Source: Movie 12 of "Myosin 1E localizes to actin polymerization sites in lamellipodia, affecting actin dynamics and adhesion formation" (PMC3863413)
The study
The authors express fluorescently tagged Myosin 1 proteins and Myosin 1E deletion mutants in cultured cells, mainly RPTPα+/+ mouse embryonic fibroblasts, and film them spreading on fibronectin to study where the motor goes and what it does at the cell edge and in matrix adhesions.

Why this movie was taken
It belongs to a set of four comparing cells that express GFP-paxillin (control), the Myosin 1E tail, Myosin 1E lacking its TH3 (SH3) domain, or full-length Myosin 1E. Here the cells express full-length mApple-Myosin 1E (red); the fluorescence also served to outline the cell for measuring its shape. The frame is split into four panels, apparently separate fields of the same condition (the caption does not describe the layout). Filming began about 30 min after attachment to a fibronectin-coated surface, with a 20× lens, one image every 2 min for about 1 h; the clock runs 0 to 62 min. Scale bar 10 µm.

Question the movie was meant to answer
How do the outline, size and orientation of cells expressing full-length Myosin 1E behave over the hour of filming?

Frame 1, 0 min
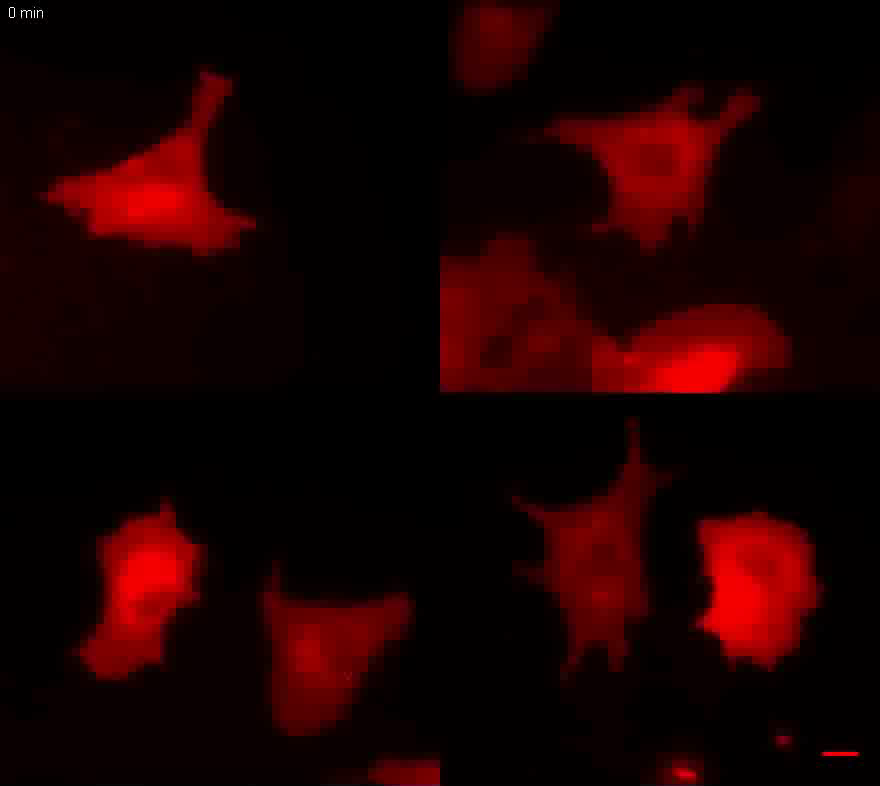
These mouse fibroblasts are settling onto fibronectin. In such cells, integrins bind the matrix and recruit paxillin and other adhesion proteins, while branched actin polymerising beneath the membrane pushes out lamellipodia. Adhesions that hold become anchors, and actomyosin contraction pulls in the edge between them, so outline and orientation reflect the balance of protrusion, grip and retraction. RPTPα, present in this line, helps activate Src-family kinases at young adhesions. Myosin 1E is a single-headed motor: its head binds actin, and its tail binds membrane lipids (TH1), and partner proteins through its SH3 domain (TH3). Comparison with the tail, the TH3 deletion and the paxillin control asks whether the complete motor alters edge behaviour.

About 30 min after attachment, the cells have already spread, but to different shapes. One is drawn into three arms with concave edges between them, as expected of membrane under tension between anchored tips. A dim cell carries several thin processes, while its brighter neighbour is compact with short projections, so expression varies widely. Myosin 1E fills the cytoplasm, is brightest in the probably thicker cell centre, and is weaker over a round area in several cells, probably the nucleus. Any narrow lamellipodial enrichment would be lost at this resolution, and direction of travel cannot yet be judged.

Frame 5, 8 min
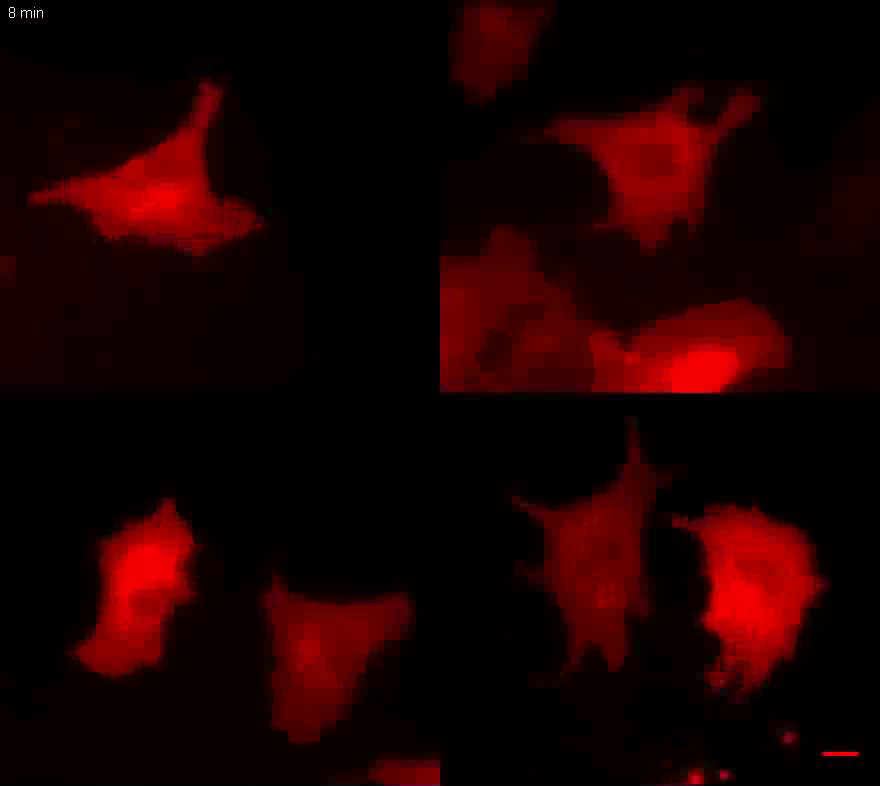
The cells are remodelling their edges locally while their bodies stay put, as expected when actin pushes at some sites and adhesions hold at others. The compact bright fibroblast is the most active. Between 2 and 4 min it shoots a narrow spike about 5 µm out of its lower end, at 2-3 µm/min, and by 8 min this has broadened into a ragged protrusion, perhaps as new adhesions let the edge fill in. Over the same minutes the corner facing its dim neighbour draws out into a thin process by 4-6 µm, roughly halving the gap between the two cells, so the compact cell lengthens. The three-armed cell redistributes its edge: one side arm lengthens by about 3 µm and thins, the upper arm pulls back about as far, and the opposite corner broadens into a rounded lobe, probably a lamellipodium.

The dim cell and the other large spread cells hardly change, so their tips are probably still anchored. Expression level alone may not explain the difference, and no cell has clearly migrated. Myosin 1E remains throughout the cytoplasm and enters the new protrusions, but edge enrichment cannot be resolved.

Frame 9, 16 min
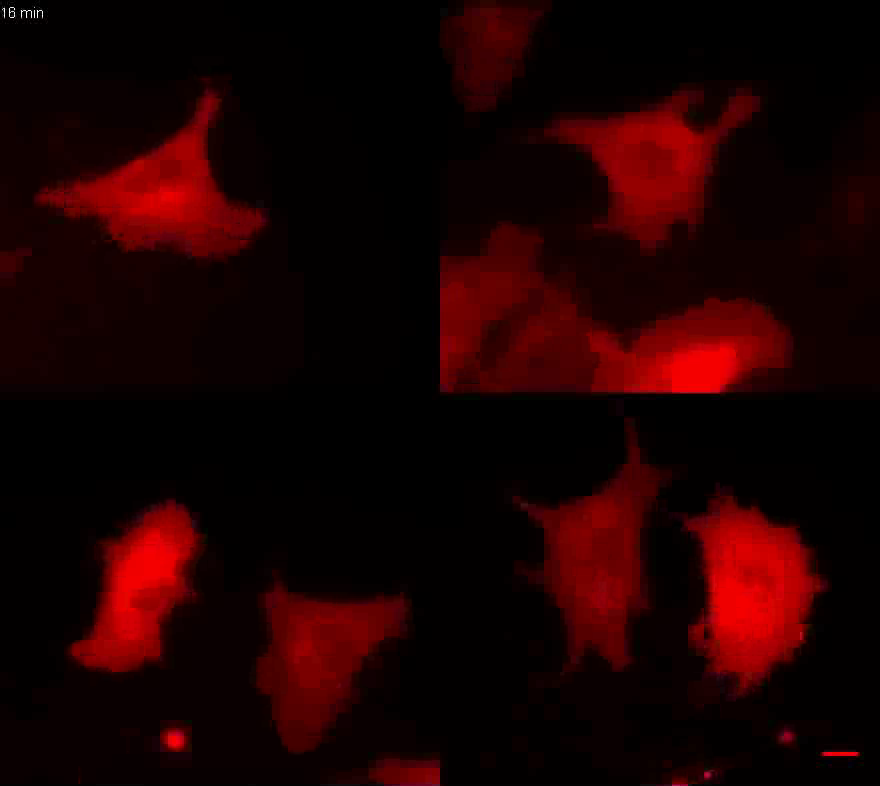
The fibroblasts keep relocating protrusion around their edges rather than committing to one front. The compact bright cell nearly stops gaining ground at its lower end, and the base of the process facing its dim neighbour slips back by 1-2 µm. At 12-14 min, however, faint extensions from the two cells come within about 1-2 µm of each other, too close to say at this resolution whether they touch. From 10 min the compact cell also pushes out a blunt projection of 3-4 µm at its upper end, and by 16 min another of about 7 µm on the lower flank facing the dim cell. This switching suggests that actin assembly is short-lived at each site and that new adhesions do not all hold. The earlier lengthening therefore did not mark the start of directed migration.

The three-armed cell keeps its broad lobe, whose front dips back about 2 µm and then recovers, while its upper arm narrows and shortens by about 2 µm. The elongated bright cell widens at its upper end as a shoulder pulls in. The triangular cell, quiet before, swells on one flank and extends its lower tip by 2-3 µm.

The dim cell and the star-shaped cell above it keep their tips, consistent with stable anchorage, though the bay between the star-shaped cell's two upper arms deepens. Myosin 1E enters the new projections, but edge enrichment remains unresolved.

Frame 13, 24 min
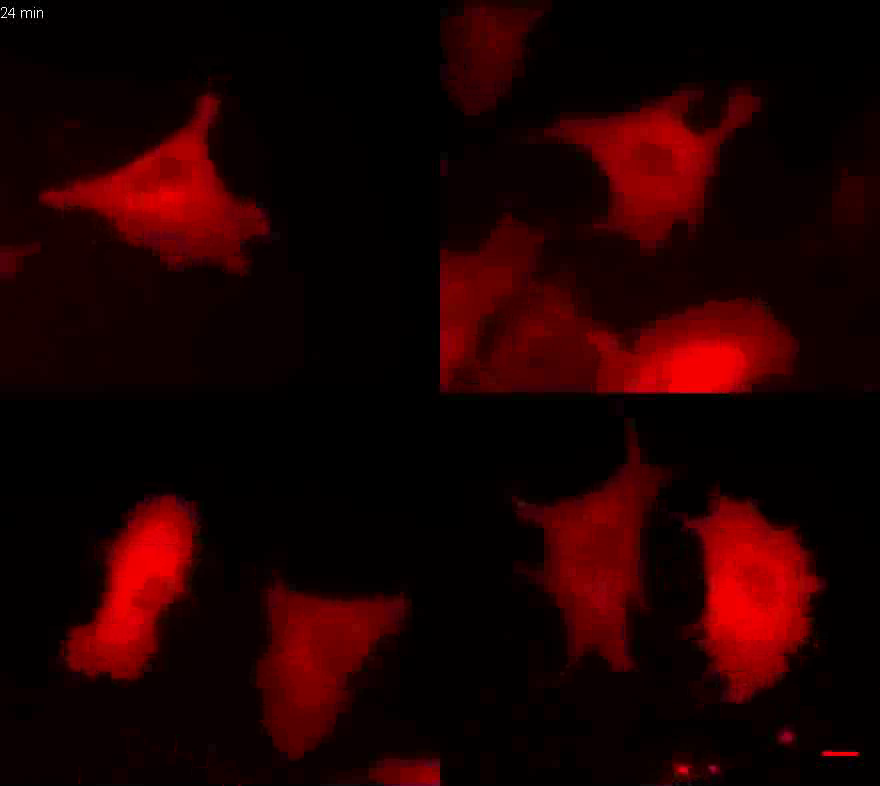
The fibroblasts are now spreading along existing axes: edges advance at the ends while the sides hold or pull in, which probably reflects branched actin pushing where fresh adhesions form and contractile actomyosin tightening the flanks. The elongated bright cell shows this best. By 20 min its upper end puts out a faint, probably thin sheet, which gains about 2 µm and brightens as thicker cytoplasm apparently moves in behind. Its lower end broadens into a foot, leaving a waist between. Protrusion at both ends lengthens the cell without moving it.

In the three-armed cell, the rounded lobe breaks into two ragged projections by 20-22 min, suggesting that only parts of that edge keep advancing or stay anchored. The side arm on the opposite side thins as its lower margin retracts.

The compact cell withdraws part of its small flank projection, by 2-3 µm, but resumes growth at its lower end, by about as much, so that site was paused rather than abandoned. Its thin process stays drawn out close to the dim neighbour. The triangular cell's tip creeps forward by about 2 µm. The dim and star-shaped cells remain stable.

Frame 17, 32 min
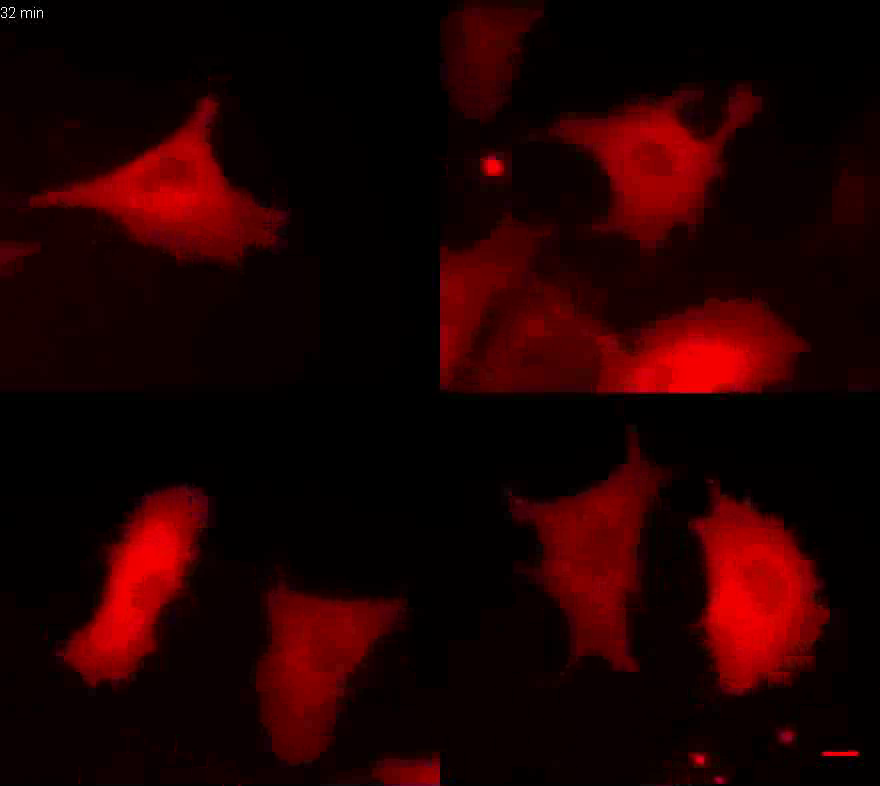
The fibroblasts are strengthening some axes and abandoning side projections, as if edges with firm adhesions keep being fed by actin assembly while weakly held ones are reeled in. In the three-armed cell, the upper of the two ragged projections advances by about 5 µm, nearly all of it between 26 and 28 min, while the lower one recedes, and the thin arm opposite also gains about 3 µm. Pushing at opposite ends stretches the cell with little movement of its nucleus. The elongated cell also lengthens: its upper end extends about 3 µm as a dim, probably thin sheet, while its foot narrows.

The compact cell switches sites again. Its lower tip loses 2-3 µm, a spike grows at its upper end at 28 min, and from about 30 min its lower flank away from the dim neighbour fills out, perhaps as a new lamellipodium. Between 28 and 30 min the faint tip of the process that faced that neighbour withdraws, and the narrowest gap between the two cells opens by about 5 µm at its faintest margins. The dim cell keeps its tips but draws in a tab on its facing lower flank by about 5 µm, so both neighbours now give ground between them. Loss of weak adhesions or a response to the close approach could each explain this.

The star-shaped cell is no longer static: the faint end of one arm shortens by a few micrometres, probably after losing grip at the tip.

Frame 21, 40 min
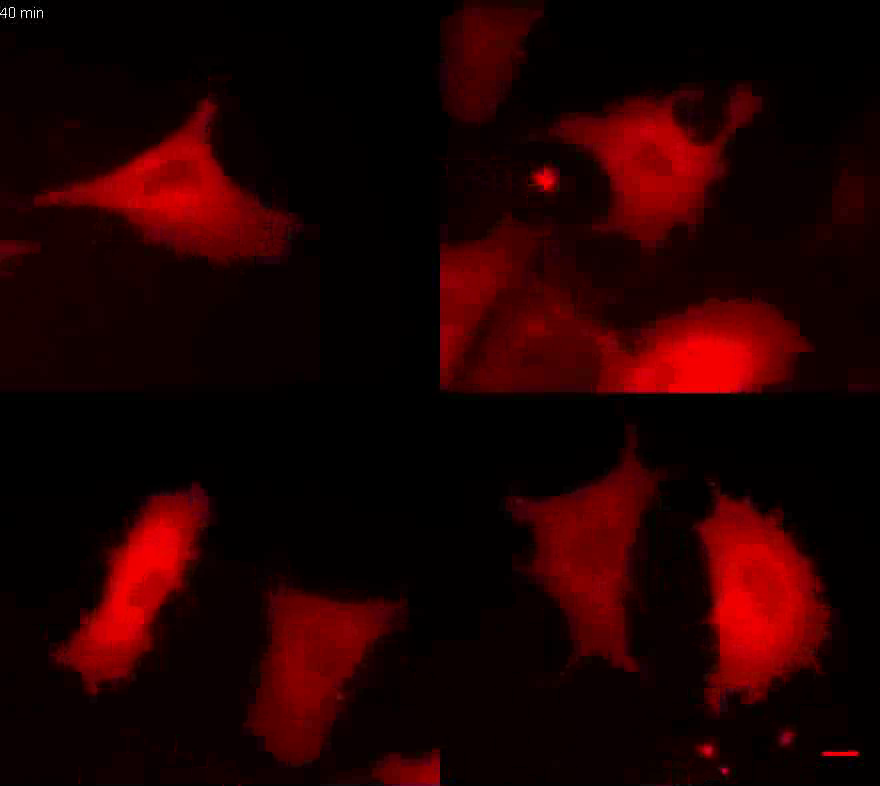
The fibroblasts are now consolidating single edges: protrusions merge or broaden while the opposite side gives ground, so weight shifts slightly without migration. In the three-armed cell, the notch between the two ragged projections fills in, and the joined lobe advances about 4 µm with a faint, probably thin rim. The arm opposite now shortens by about 2 µm, which could mean tension is pulling on a weakening anchor, though the nucleus barely moves.

The compact cell again rebuilds its lower end, gaining roughly 5 µm, mostly from 36 min. Its lower flank stays filled out, supporting the idea of a lamellipodium there, while the side facing its dim neighbour pulls in and becomes smoothly concave, probably under contractile tension. The triangular cell spreads sideways at its lower end.

The elongated cell's foot splits into two points and its upper sheet narrows, so lengthening slows. The dim and star-shaped cells stay largely anchored. Myosin 1E remains diffuse, with no resolvable edge enrichment.

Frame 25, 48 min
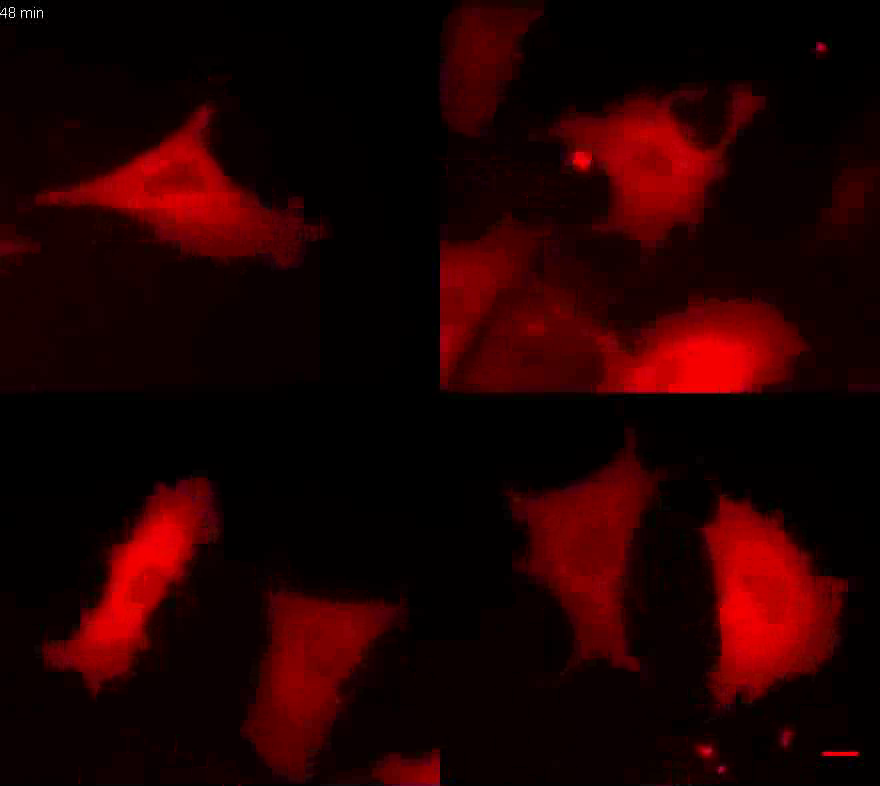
The compact fibroblast is beginning to look polarised, with one flank pushing while the opposite side gives way. The flank away from its dim neighbour advances by about 5-6 µm into a new corner, in bursts at 40-42 min and again at 46-48 min, while the concave side facing that neighbour creeps in by only about 1 µm and its upper spike thins to a faint trace. The nucleus has moved about 2 µm toward its lower end. Actin assembly probably drives the broad front and actomyosin tension draws in the rear. This could be an early crawling step, but earlier fronts here did not last.

The three-armed cell's lobe breaks up again: a faint, narrow projection gains about 6 µm and a knob forms above it, while the upper arm shortens by 2-3 µm. The opposite arm holds, so its anchor has not failed. The elongated cell resumes spreading at both ends, its upper sheet widening while its foot extends one point. The triangular cell's lower tip extends by about 4 µm and sharpens. The dim cell keeps its tips while its facing flank continues to draw in, and the star-shaped cell thins the base of one upper arm but stays anchored.

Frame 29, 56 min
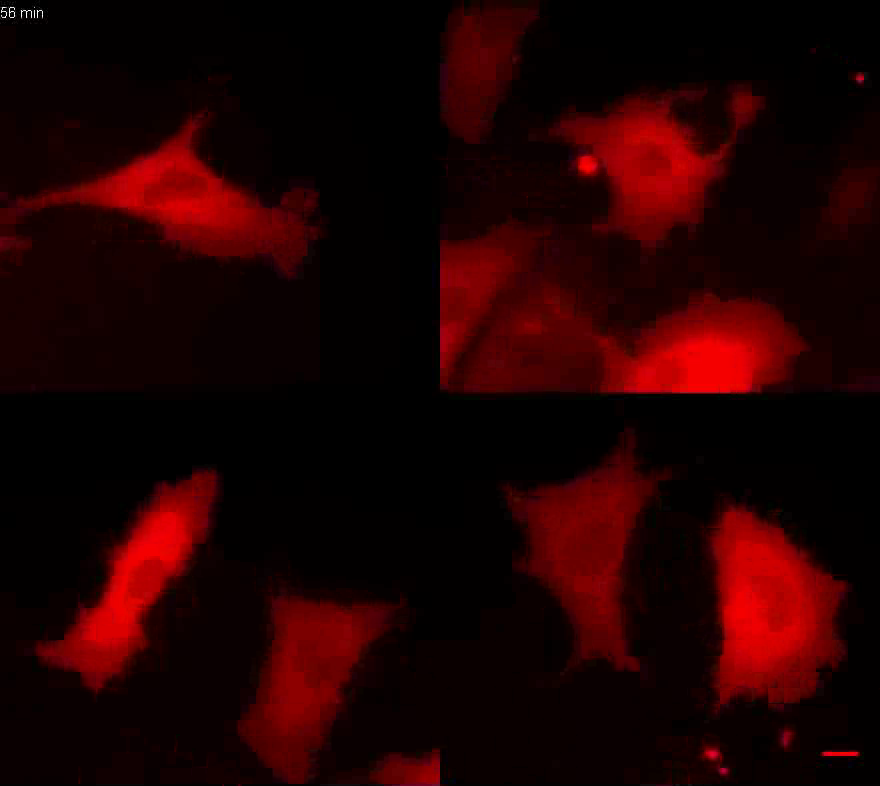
The compact fibroblast is still polarised, but its front has swung round. The flank corner that was leading stops gaining, and the lower flank beside it fills out, mostly after 52 min, as a broad, ragged margin, probably a lamellipodium. The upper end and the side facing the dim neighbour pull in by 1-3 µm. The nucleus moves about 3 µm the same way, toward the outer and lower flank, so the cell body is now following its edge. This looks like the start of a step rather than established migration.

The three-armed cell extends its thin arm again by about 5 µm, in small advances between 48 and 56 min (roughly 0.6 µm/min). This is slower than the sudden spikes seen in other protrusions, but it shows that the arm is not simply a passive, stretched tail. A faint process of a cell mostly outside the field spreads along the field edge over the same minutes, so the arm's tip may be meeting a neighbour, and where one ends and the other begins cannot be resolved. On the opposite lobe, the narrow projection stops and slips back about 1 µm while the knob rounds out and the lower corner advances 2-3 µm; the upper arm shortens by about 2 µm.

The elongated cell gains about 2 µm at each end, and one arm of the star-shaped cell thins to a strand but keeps its tip, suggesting its anchor holds. The dim cell keeps its tips.

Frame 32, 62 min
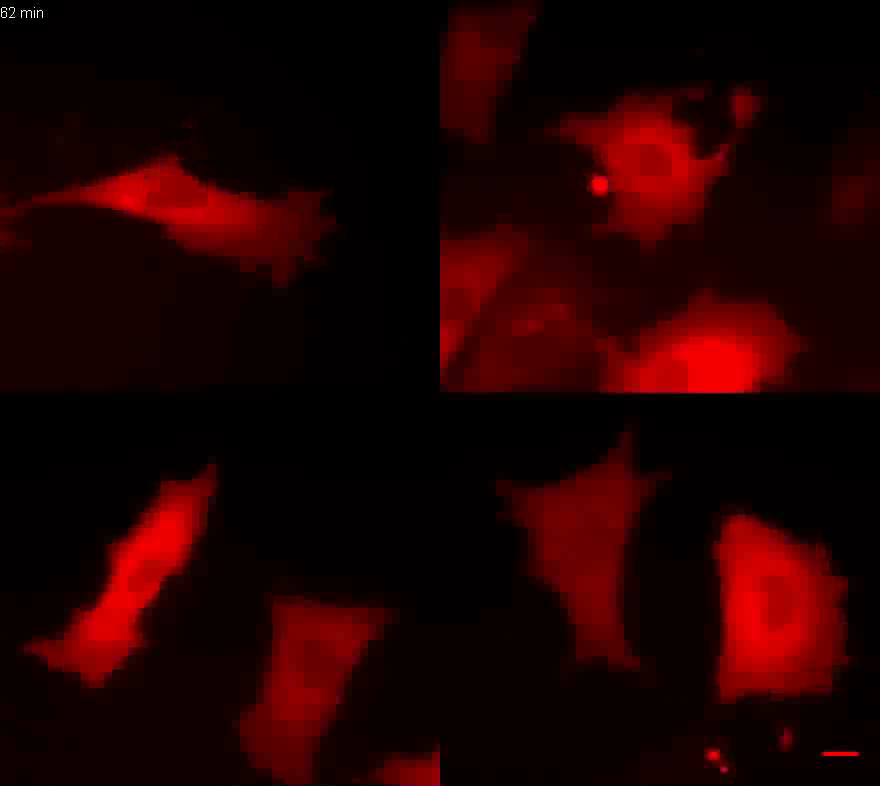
The three-armed fibroblast is losing its third anchor and becoming bipolar. Its upper arm, shortening for most of the hour, collapses by about 11 µm, accelerating from under 1 µm/min to 3-4 µm/min in the last 2 min and leaving a blunt shoulder. So fast a pull-in suggests that the tip lost grip and recoiled under actomyosin tension. The cell body follows: its nucleus shifts about 3 µm away from the lost arm, toward the line joining the two remaining ends. Meanwhile the opposite lobe absorbs its knob and advances 3-4 µm as a broad, ragged front, while the thin arm stays extended. The cell has reoriented its shape and recentred its body, without clear directed migration.

The compact cell has not completed a step: its upper end gives up another 2-3 µm and its outer flank fills in, but its nucleus moves only about 1 µm. The elongated cell extends one point of its foot by about 3 µm while its upper sheet narrows to a spike. The star-shaped cell's strand fades until its bright tip is barely connected to the body, as if the tip grips while the arm is pulled away from it. The dim cell keeps its main tips. Over the hour most cells reshaped with limited displacement, but the bodies of the compact and triangular cells moved by about 9 µm; whether Myosin 1E alters any of this needs the comparison movies.

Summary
In spreading fibroblasts, actin assembly pushes the edge out, integrin adhesions hold some sites, and actomyosin tension pulls in the rest. The movie shows only the outcome in outline, since neither actin nor adhesions are labelled. Already spread at 0 min, these cells kept moving their protrusions. The compact bright cell switched sites repeatedly, then from about 40 min advanced the flank away from its dim neighbour and withdrew the opposite side; its nucleus moved roughly 8 µm over the hour, most of it after 40 min. The elongated cell grew at both ends, from about 53 to 73 µm. The three-armed cell built a broad lobe, extended its thin arm by about 5 µm at 48-56 min, and lost its upper arm by 62 min, ending bipolar. The triangular cell gained at least 12 µm at its lower end, up to the edge of its panel, while its upper corners receded. The dim and star-shaped cells kept most tips, but the dim cell's facing flank drew in and its body shifted about 5 µm the other way.

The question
The movie answers partly. Outlines are dynamic but vary between cells (compare 0, 32 and 62 min). The three-armed cell changes most in orientation, from triangular to a single long axis. The elongated cell's axis tilts by about 14°. The bodies of the compact and triangular cells shift about 9 µm, and the star-shaped cell only about 2 µm. No shared direction appears. Size mostly rises: the outlined area of the compact cell grows by about a third and that of the triangular, dim and elongated cells by roughly 10-17%, the star-shaped cell changes little, and the three-armed cell shrinks when its arm collapses. Faint edges and one arm reaching the field edge limit precision. In the paxillin control movie, all four main cells end with smaller outlined areas, mostly by 8-15%, and one also loses an arm and becomes bipolar. So arm loss is not special to Myosin 1E. The difference in area is suggestive, but with few cells, different fluorophores and different starting shapes, it cannot be attributed to the motor.

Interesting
First, processes of the dim and compact cells come within about 1-3 µm from 12 to 28 min. The compact cell's process then withdraws, both facing sides retreat, and the gap between the bodies widens from about 16 to 25 µm. Contact inhibition of locomotion, in which protrusions collapse when cells meet, is known in other cells (PMC2927909), but actual contact is not resolved here. Confidence is high for the widening, low for the cause. Test: higher-resolution membrane imaging of paired and isolated cells.

Second, the three-armed cell's upper arm collapses minutes after its thin arm lengthens. Tension along the new axis may have broken a weak anchor, though the arm had been shortening for most of the hour. Confidence is moderate for recoil, low for coupling. Test: image paxillin with traction force microscopy, and inhibit myosin II with blebbistatin.

Third, the two brightest cells, compact and elongated, have edge turnover of about 0.11-0.13 µm/min, against 0.06-0.08 in the dim and triangular cells, so edge activity might scale with Myosin 1E dose. Confidence is low: the star-shaped cell is moderately bright yet the least active (0.03-0.04), and outlines of bright cells are easier to follow. Test: relate edge speed to fluorescence in many cells, with an mApple-only control and inducible expression.

